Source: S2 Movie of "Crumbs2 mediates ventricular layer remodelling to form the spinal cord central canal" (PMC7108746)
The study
The authors use mouse and chick embryos to ask how the long lumen of the embryonic spinal cord is remodelled into the small central canal, a process that includes a shortening of the lumen from its dorsal side. They study the cells lining the dorsal lumen and the radial glia of the dorsal midline.

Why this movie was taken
It is part of the live-imaging description of normal cell behaviour. Mouse thoracic/lumbar spinal cord (E13) was electroporated, cut into 300 µm slices and cultured for about 24 h before filming. Here a high number of dorsal cells was electroporated (20–30 per slice); a companion movie has fewer. Membrane-GFP (green) outlines electroporated cells and their processes; histone-RFP (red) marks their nuclei. Unlabelled cells are not visible. Single panel, dorsal up, widefield deconvolution microscopy. Scale bar 50 µm. 100 frames; frame interval and total duration are not stated for this movie, and no cell types are labelled in the frames.

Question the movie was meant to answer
How do the labelled dorsal cells and their nuclei behave over time, and do they change position or shape within the slice?

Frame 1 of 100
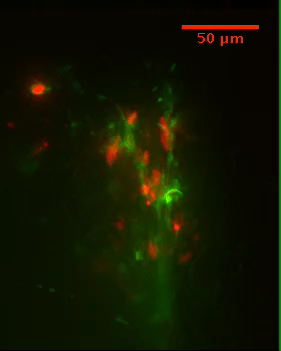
The dorsal wall of the embryonic spinal cord is built as a pseudostratified epithelium, but at this age that order is starting to break down. From other work, progenitors in such an epithelium keep an apical end at the lumen and send a basal process toward the outer surface, while the nucleus travels between the two during the cell cycle and divides apically. In mouse embryos the dorsal part begins to lose its pseudostratified arrangement at E13.5 and shortens sharply by E14.5, with few apoptotic cells (PMC6956438). At the dorsal midline, roof plate cells stretch into radial glia that keep contact with the lumen's lining and the pia, so their processes run dorsoventrally (PMC8395932). Filming the labelled cells tests whether their nuclei and processes shift or change shape as this happens.

Here the labelled cells form a dorsoventral column near the presumed midline. Many histone-RFP nuclei are elongated along that axis, and membrane-GFP traces thin, beaded processes beside them toward the dorsal side, as expected of radially oriented progenitors or glia. Nuclei at staggered heights fit a pseudostratified arrangement or one already loosening, since the slice has been cultured for about a day. A bright GFP arc within the column could be a rounded cell's edge or a crowded apical ending; the lumen itself is unlabelled, so its tip cannot be placed. A compact, isolated nucleus lies well lateral, possibly in a cell that has left the epithelium or is unhealthy. One frame cannot reveal movement.

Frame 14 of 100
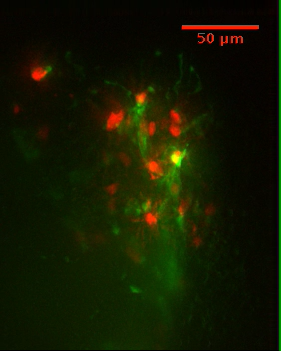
The labelled population shifts dorsally as a group. This looks more like the tissue or slice moving than like cells migrating independently, because the isolated lateral nucleus and distant labelled debris move the same way. Most ventral nuclei and debris rise 11–24 µm, but the isolated nucleus and the dorsalmost column nuclei only 7–14 µm, so the column also shortens slightly along its dorsoventral axis. Tissue contraction, settling or tilting of the slice could all do this. Wavy dorsal processes, where a straighter one ran before, would fit slackening.

Against that drift, two cells change individually. One cell's membrane-GFP arc reshapes from frame to frame, into a cup and then a compact bright patch, while an adjacent nucleus goes from elongated to compact, moves about 8 µm laterally past its neighbours and ends up overlapping it. If both belong to one cell, it may be retracting and rounding, either before mitosis or because it is dying. No chromosome separation is visible here. Ventrally, an elongated nucleus rounds up, and by frame 13 fine RFP-filled branches radiate from it beside small membrane-GFP fragments. Histone-RFP should stay nuclear, so this is either leaked reporter or, as a guess, a phagocyte carrying engulfed label. The long dorsal nucleus now resolves into two stacked bodies, probably neighbours that overlapped earlier, though division is not excluded.

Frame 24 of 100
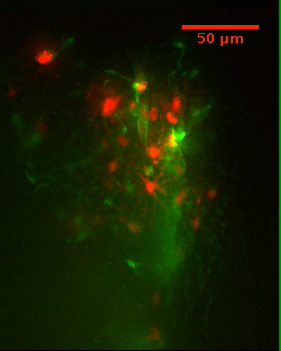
One cell in the column extends an exploratory process. Its membrane-GFP process reaches dorsolaterally, almost 30 µm from the nucleus, and ends in a splayed tip like a growth cone. The tip rounds, broadens and dims without coming closer, while bright membrane gathers again beside the nucleus, so membrane is redistributed but the process is not visibly withdrawn. The nucleus barely leaves its neighbours. This weakens my earlier reading of rounding for mitosis or death; the cell is probably an exploring young neuron or a detached, motile cell.

Ventral to it, the branched cell becomes stellate, with longer thin branches that change length and touch a small membrane-GFP-ringed body, as a microglial cell sampling debris might; its identity is a guess. It climbs about 21 µm, roughly 6 µm more than the nuclei around it predict, so it may already move a little on its own.

The tissue continues drifting dorsally, and unevenly: dorsal nuclei rise 7–10 µm, several ventral ones 15–20 µm, so the column shortens further. Tilt or contraction of the slice could still explain this. The stacked dorsal nuclei overlap and separate again, favouring neighbours over division.

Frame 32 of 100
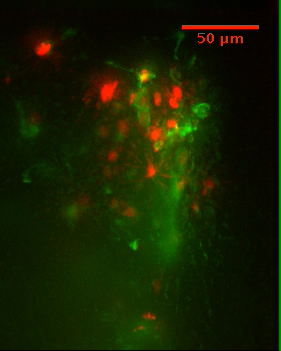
A chromatin mass at the ventral end of the labelled column breaks apart, more probably through cell death or as engulfed debris than by division. Its histone-RFP signal sharpens into a two-pronged body, then abruptly becomes two separate bars, 7–9 µm apart. Sister chromatid sets should match, but the dorsal bar is at least twice the size of the other, and the smaller one soon sheds a fragment. Both bars jump about 8 µm sideways as they separate, away from a dim RFP haze and unlike the nucleus above, so the cell holding them is probably shifting its contents. A tilted anaphase is not fully excluded.

Dorsally, the bright GFP cell keeps remodelling: its membrane overlaps the adjacent nucleus, then spreads laterally as ragged protrusions. The dorsolateral tip brightens again and opens from folded arcs into a ring about 11 µm wide. My growth-cone reading is therefore less secure, since this could be a separate rounded cell with ruffling membrane.

The stellate cell still reshapes its branches, but its body moves with its neighbours. A small membrane-GFP-ringed body beside it climbs about 16 µm and meets the compact nucleus dorsal to it, perhaps debris being moved. The whole slice continues drifting dorsally, mostly by 5–12 µm.

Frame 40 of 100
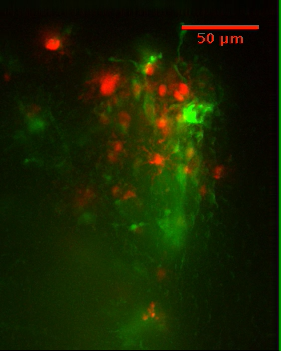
The ventral chromatin keeps behaving like debris. The two histone-RFP bars draw together instead of re-forming two nuclei, and the chromatin becomes a cluster of small round bodies. That fits nuclear fragmentation during cell death, or a phagocyte carrying nuclear debris.

The bright GFP cell gathers its membrane into a compact body, then sends a ragged extension dorsolaterally. The neighbouring ring persists until this extension reaches its position, then is no longer distinct. The ring may have been part of this cell's ruffling edge, or a separate body that it contacted or engulfed. The cell's bright body shifts dorsally about 10 µm, against 4–7 µm for nearby nuclei, so drift explains only part of it.

The dorsalmost cell redistributes membrane dorsally into a short protrusion, while its nucleus stays with the tissue. The stellate cell's branches shorten and thicken around a body that doesn't migrate, which is microglia-like but unproven. The uneven dorsal drift continues.

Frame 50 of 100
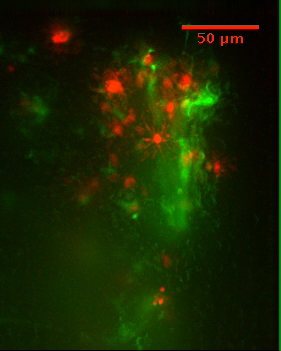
A spindle-shaped midline cell sends a process dorsally. Over about two frames, from frame 48, its bright membrane-GFP tip advances about 17 µm to the level of the dorsalmost nucleus, far beyond local drift, and leaves a straight dorsoventral strip behind it. This resembles a midline radial glial cell; in embryos, roof plate cells stretch along the midline into such glia (PMC8395932). Membrane refilling an existing thin process is also possible.

Several cells with the stellate cell's features are now reshaping, which strengthens the microglia reading. The stellate cell rounds its body and extends thin branches on all sides, spanning about 25 µm. A bright dorsal cell rounds up and gains a fringe of fine processes, and a cell flanking the column becomes branched. RFP fills these branches with little matching membrane-GFP, so they are probably phagocytes carrying label from dead electroporated cells; leaked reporter isn't excluded. The stellate body rises about 14 µm, against 9–11 µm for its nearest neighbours, so any migration of its own is small.

Ventrally, the chromatin stays as separate round bodies and one moves away from the rest, supporting death or engulfed debris over division. The bright GFP cell opens its compact body into a ragged dorsolateral sheet. The dorsalmost cell's long lateral process shortens and fades. Uneven dorsal drift continues.

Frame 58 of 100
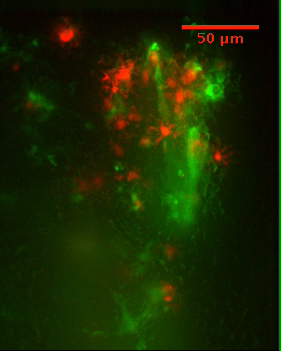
The microglia-like cells are the most active part of the slice. The large bright dorsal one resolves abruptly into two branched bodies about 17 µm apart, which come back together until they nearly merge. This looks more like two overlapping motile cells than a division, since no condensed chromatin was seen beforehand. The stellate cell trades many thin branches for fewer, thicker ones while its body moves with the tissue, and the flanking cell extends clear lateral branches.

The midline cell's process keeps extending. Its bright tip advances about another 14 µm and passes the dorsalmost nucleus, forming a membrane cap above it on a straight strip, as in midline radial glia. The stellate cell sits at the strip's ventral end.

The bright GFP cell gathers its ragged sheet into a compact patch, which opens into a ring about 11 µm across. A second ring here favours this cell's own membrane folding or ruffling, perhaps around a vacuole or engulfed body, over a separate neighbour.

Ventrally, the chromatin bodies regroup into a broken ring, still fitting debris or a dying nucleus. Most column nuclei rise 4–9 µm and the dorsalmost ones 1–2 µm, so the column still shortens while drifting slightly sideways.

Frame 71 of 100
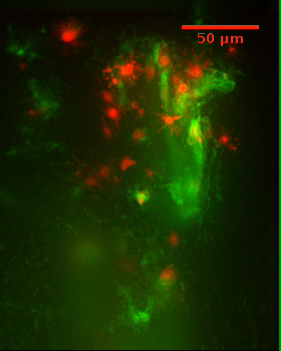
The bright GFP cell behaves as a persistently ruffling, exploratory cell. Its membrane ring collapses into a compact patch, then spreads into a folded dorsolateral sheet with a scalloped edge, so the ring was probably transient membrane folding rather than a stable vacuole or engulfed body. As it spreads, membrane-GFP appears abruptly beside a nucleus within the column, then shifts ventrally and fades. This could be the same cell's trailing part or a separate cell coming into focus.

The midline cell's dorsal end gives up its cap soon after frame 61. The strip then brightens and thickens into a spindle tapering dorsally, while a separate patch of membrane stays by the dorsalmost nucleus. That nucleus moves laterally about 4 µm beyond the local drift, ending beside the process; soma rearrangement or slice tilt could explain this.

Another dorsal body shows radial branches, joining the microglia-like cells, while the stellate cell's branches become mostly lateral. The ventral chromatin merges into one rounded body, which weakens my fragmentation reading, although overlap or defocus could hide separate pieces. Uneven dorsal drift continues: the stellate cell rises about 7 µm and the dorsalmost nucleus sinks about 3 µm, bringing them about 11 µm closer.

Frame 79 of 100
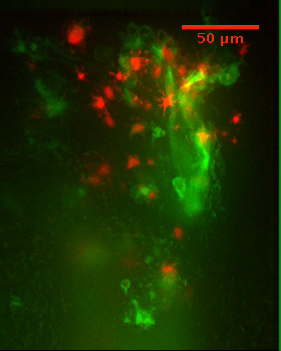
The microglia-like cells now move independently of the tissue. Most column nuclei rise only 1–6 µm, yet the stellate cell climbs steadily about 12 µm while extending and retracting short branches, so my earlier view that its body merely drifts no longer holds. Its body overlaps the ventral part of the midline process as it climbs; in other work, embryonic microglia move in contact with radial glial fibres (PMC10213237), though overlap here need not mean contact. The flanking cell moves about 15 µm dorsolaterally, loses its branches and leaves small RFP bodies behind, perhaps trailing fragments or engulfed material. A small branched cell probably breaks away from the dorsal cluster and travels about 20 µm laterally before stopping. Such crawling fits phagocytes patrolling for debris, though no microglial marker confirms it.

The bright GFP cell narrows its folded sheet to a neck ending in a ring, so the rings recur as it ruffles. Membrane-GFP then brightens suddenly beside a column nucleus, possibly as the cell retracts or a neighbour comes into focus. Between the column and a labelled cell on its other flank, a small membrane-GFP body brightens, branches and moves toward the column, perhaps that cell's exploring process.

The midline cell stays a straight spindle, as expected of radial glia. Dorsal and ventral nuclei drift similarly here, so column shortening has paused.

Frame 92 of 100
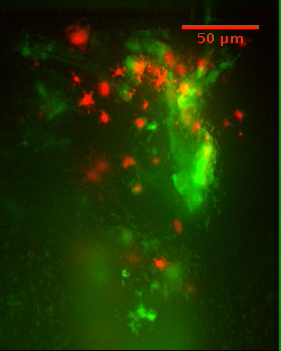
A compact histone-RFP nucleus travels ventrally through the column, against the slow dorsal drift. Between frames 84 and 88 it moves about 23 µm, leaving the level of the bright GFP cell and stopping just above another nucleus, then creeps back about 5 µm. Nuclear or soma translocation in a progenitor or young neuron could do this; a rounded, crawling phagocyte is not excluded.

The stellate microglia-like cell now shows polarised crawling, the strongest evidence yet that it migrates on its own. It rises slowly, then quickly, gaining about 15 µm and reaching the dorsal cluster. During the fast phase it replaces radial branches with thick dorsal ones, as a leading edge would. Most other nuclei move 5 µm or less, so drift cannot explain this. One microglia-like cell lateral to the cluster shifts about 8 µm outward and regrows star-like arms, then stays; the others mostly stay local.

The bright GFP cell pulls its ring-ended sheet into a rounded body, then extends a tapered dorsolateral process, so exploration continues. Farther ventrally, bright membrane-GFP beside a column nucleus broadens and shifts ventrally, briefly raising a fringed dorsal edge, where a small branched RFP body appears. Overlap or focus could contribute.

Several dorsal nuclei sink 1–3 µm while a ventral one rises about 4 µm, so column shortening probably resumes, perhaps by slice contraction.

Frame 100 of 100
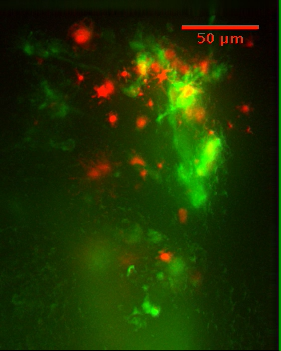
Microglia-like cells end the movie still crawling and making contacts. One star-shaped cell lateral to the dorsal cluster hardly moves relative to its neighbours at first, then jumps about 6 µm medially and presses against a rounder cell, which mostly drifts. A smaller body farther ventrally climbs about 9 µm while the cell above it stays level. The earlier stellate cell has stopped at the dorsal cluster; it briefly extends a lateral branch and retracts it. Patrolling phagocytes would behave this way, though identity remains unproven.

In the column, the tapered dorsolateral process shortens as membrane-GFP gathers around a dorsal nucleus. The small membrane-GFP body between the column and a labelled flanking cell reaches to the column, pulls back and reaches it again, finally seeming to join this membrane. It is compact beside the flanking cell at the start, so it is more likely that cell's exploring process, or a separate motile cell, than an outgrowth of the column. The nucleus that had travelled ventrally continues creeping back, by about 7 µm.

Ventral nuclei rise 5–8 µm and dorsal ones less, with one sinking slightly, so shortening continues. Because the lumen is unlabelled and the slice may contract or tilt, this cannot be equated with lumen remodelling.

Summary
The dorsal spinal cord wall is a pseudostratified epithelium that, in mouse embryos, begins to lose its order at E13.5 and collapses dorsally by E14.5 (PMC6956438), while roof plate cells stretch into midline radial glia (PMC8395932). At frame 1, elongated histone-RFP nuclei and thin membrane-GFP processes fit dorsoventrally oriented progenitors or glia. Times are frame numbers because the interval is unknown.

The labelled tissue drifts dorsally from the start, and its ventral part moves further. From frame 32 to 100, the distance between the dorsalmost and a ventral nucleus falls from roughly 138 to 104 µm. A spindle-shaped midline cell extends a process dorsally between about frames 48 and 58, forming a straight strip, then loses its dorsal cap after frame 61.

One membrane-GFP cell repeatedly extends, folds and reshapes sheets and rings. Branched, RFP-filled cells, probably phagocytes, appear from about frame 13, become widespread by frame 50 and clearly crawl between frames 71 and 92. A nucleus travels about 23 µm ventrally between frames 84 and 88. A ventral chromatin mass breaks into unequal pieces at frame 29, forms several round bodies by frame 40, then one rounded body by frame 71. I saw no convincing division.

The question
The movie answers this partly. Labelled cells do change position and shape. Most nuclei move mainly with the tissue (frames 1–100), while the column shortens (frames 32–100). A few cells move or reshape individually: the ruffling GFP cell (frames 14–100), the midline cell that extends a process (frames 48–58), the stellate cell, which climbs past its neighbours (frames 71–92), and the nucleus that runs ventrally (frames 84–88). Many labelled bodies look more compact or branched by frame 100 than the elongated nuclei of frame 1, but these may not be the same cells.

The lumen is unlabelled, cell types are unmarked, and the slice may contract or tilt. The movie therefore cannot show whether lining cells leave the lumen, or whether column shortening is lumen remodelling.

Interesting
1. Branched RFP-filled cells crawl toward and within the dorsal cluster (frames 50, 79, 100). They may be microglia clearing dying electroporated cells, which would make some RFP a record of engulfment. The companion slice with fewer electroporated cells also contains a branched RFP cell, and one of its GFP cells rounds up, breaks into fragments and leaves a compact RFP body, so labelled cells probably do die in these cultures, although apoptosis is rare in embryos (PMC6956438). I am moderately sure of phagocytes, less of microglia. Film slices carrying a microglial reporter, then stain for IBA1 and cleaved caspase-3; depleting microglia should remove these cells.

2. One GFP cell cycles through sheets, rings and compact bodies (frames 32, 50, 79). It could be a cell leaving the epithelium or an exploring young neuron. The ruffling is clear; its identity is uncertain. Sparse labelling, confocal stacks and later SOX2, NESTIN and TUJ1 staining would test this, and would also show whether the midline cell is radial glia and whether the nucleus that runs ventrally belongs to a neuron or a progenitor.

3. The column shortens, and the isolated lateral nucleus also ends nearer the dorsalmost one (68 µm at frame 32, 58 µm at frame 100). Shortening in both directions suggests contraction of the whole slice, though tilt or active midline tension remains possible. I have low confidence in the cause. Track fiducial beads in 3D with a labelled lumen, and compare myosin inhibition with midline laser cuts.

